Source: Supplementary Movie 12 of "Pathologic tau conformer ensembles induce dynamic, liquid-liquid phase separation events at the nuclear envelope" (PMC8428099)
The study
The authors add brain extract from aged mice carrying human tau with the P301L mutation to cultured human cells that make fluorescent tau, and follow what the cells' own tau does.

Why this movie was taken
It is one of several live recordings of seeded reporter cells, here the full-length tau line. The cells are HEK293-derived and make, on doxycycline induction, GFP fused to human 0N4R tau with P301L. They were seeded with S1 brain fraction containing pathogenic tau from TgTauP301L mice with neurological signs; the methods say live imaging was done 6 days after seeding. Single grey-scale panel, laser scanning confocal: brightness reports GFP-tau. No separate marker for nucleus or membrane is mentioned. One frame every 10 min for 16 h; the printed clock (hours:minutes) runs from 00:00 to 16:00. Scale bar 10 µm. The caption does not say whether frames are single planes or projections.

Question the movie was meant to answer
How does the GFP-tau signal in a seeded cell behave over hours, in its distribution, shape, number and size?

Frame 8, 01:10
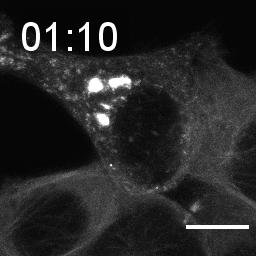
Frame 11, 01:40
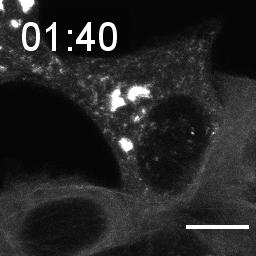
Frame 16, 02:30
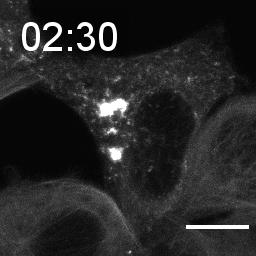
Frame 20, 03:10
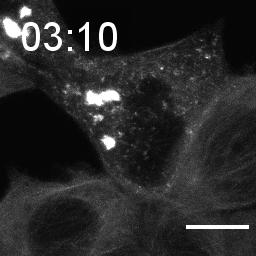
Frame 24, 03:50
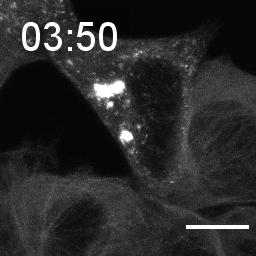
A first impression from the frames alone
The big deposits look modular, with roughly 2 µm lobes that persist, hinge, part and re-pack. Seen: the piece that separates at 01:10 is just over 2 µm, the lower deposit stays near 2 µm for 13 h, and the joined body still shows notches and lobes of similar scale at 16:00. The body bends into V, hook, C and S shapes without rounding up. Inference: large inclusions may be adhesive clusters of self-limited units rather than single masses that grow. Limits: the signal is saturated, and optical blur alone can make small objects look alike in size.

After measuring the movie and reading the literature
Lumpy tau clump bends; fixed units not shown
In one cell, a bright clump of tau protein beside the nucleus bends for hours and once splits and rejoins, but the roughly 2-micrometre "units" read into it are no more regular than pieces cut from a simulated bumpy ribbon of the same width.

The tests that would decide whether this tau body is modular (unsaturated volumes, photoconversion of one lobe, electron microscopy) cannot be run on this clipped recording, and the one test that could be run went against the proposed 2 µm unit.

A human cell seeded with pathogenic tau carries a large bright tau body and a smaller deposit beside its nucleus. Some behaviour is plainly seen, in one cell. The large body separates once, at frame 8, into pieces of 4.26 and 4.16 µm2, which stay apart for four frames and meet again at frame 12 with a visible seam. The lower deposit stays near 2.74 µm2 over 74 frames, with a small but significant upward drift, and joins the body at frame 80. The body bends back and forth, and its axis ratio does not climb steadily over frames 12-89. It does become compact at the very end, a point against 'never rounds up'.

The modular reading is not supported. Lobe diameter shifts from 2.4 to 1.95 µm with threshold, and the body reads as one, two or three lobes in 23, 38 and 6 of 67 frames. Simulated bumpy ribbons of matched area and width, with no units, give similar counts, median (2.4-2.5 against 2.3 µm) and spread (CV 0.20-0.24 against 0.20). Identical-disc chains give 0.09-0.14. Limits: ribbon width was taken from the data, real units could vary more than my discs, and the real body is notchier than the ribbons. Parts of some kind are therefore not excluded.

Lobed bodies are visible in Movie 2 of the same line and in Movie 14, not in the unseeded control. Splitting and rejoining was not tracked there. Inclusion sizes are broad, with no shared 2 µm peak in four seeded movies, but only Movie 2 uses this cell line.

The best account is a cohesive, gel- or solid-like aggregate, perhaps gathered from irregular smaller ones. Material state and the cause of bending are untested, and a focus change could explain part of the separation.

The paper prints this cell in Supplementary Figure 2b as droplet fusion, shows circularity falling with size and models growth by recruiting smaller bodies, and cites fusion and fission from earlier work. A polyglutamine study describes size-limited clusters assembling into a compacting aggresome. What is left is modest: this one body fits the liquid-droplet label poorly.

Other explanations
These overlap and do not sum to one.
1. Adhesive cluster of pre-formed aggregates of NO fixed size: about 0.5 (a statement on composition, compatible with the best explanation). For: seam and rejoining, 1 event; the deposit joins at frame 80; in Movie 2 scattered pieces become fewer, larger clumps after frame 25, by eye only. Against: saturation hides boundaries after joining.
2. Self-limited ~2 µm units (first reader): about 0.06. For: two split pieces and the deposit near 2 µm. Against: null; deposit drifts upward; Movie 2, same cell line, median 1.23 µm, p10-90 0.69-2.48; Movie 11, 1.21, 0.82-2.70; Movie 13, 1.64, 0.75-6.19; Movie 14, 1.46, 0.72-2.87 with visibly larger lobes; Fig 2e plots growth past 7 µm2 in 4RD-YFP cells. Movies 11, 13 and 14 are the other cell line, so only Movie 2 is a like-for-like size check.
3. Liquid droplets fusing (authors): about 0.1 for this body. For: parts join; compact at frame 97. Against: no steady rounding for about 13 h, split into non-round pieces.
4. Focus or optical-section change through one 3-D folded mass: about 0.25 for the frame 8-11 split. For: Z-stacks were acquired, no projection is stated, frame 1 is defocused, area drops after frame 83. Against: both pieces look equally sharp (by eye) and summed area stays 7.9-9.2 µm2. No other plane is available to test it.

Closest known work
Nearest opened: PMC8428099 (source): irregular larger inclusions, fusion, growth by recruiting smaller bodies, and fission cited from ref 41. Different: calls it liquid-like; no lobe analysis.
PMC6322900 (opened at keyword passages): polyQ in HEK cells forms branched clusters of about 0.5-1 µm, limited by fragmentation, with fusion, then assembling into a perinuclear aggresome that compacts. Same: juxtanuclear mass built from smaller size-limited bodies. Different: polyQ, smaller units, super-resolution.
PMC7882582 (opened at passages): tau-Dendra2 inclusions in brain slices keep size while tau is replaced, half-life about 1 week. Different: neurons, no lobes.
PMC8368079 (not opened; search opening only): mutant huntingtin inclusions in yeast grow by collision.
Ref 41 was not found in the open collection by three searches; I rely on the source's description.
Left as new: only that this one cell, over frames 12-89, shows no steady rounding, which fits its 'droplet' label poorly.

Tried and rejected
Lobe segmentation at three thresholds and three smoothings; ribbon null and disc-chain control. The cut-position test (0.43 against 0.40) does not discriminate. Narrower ribbons (1.27 µm) mostly split into 2-3 lobes and wider ones (2.86 µm) almost always give one, so lobe size follows width. Seam search in false colour: interior clipped apart from the frame 12 seam and a dim patch at frame 70. Pooled inclusion sizes: no shared 2 µm peak in four other seeded movies; in the main movie the 2 µm bin is mostly the same deposit counted repeatedly. Unseeded control: 1 object at threshold 200, 0 at 245, 9 at 120. Not done: lobe segmentation or event tracking in the other movies; focus test.

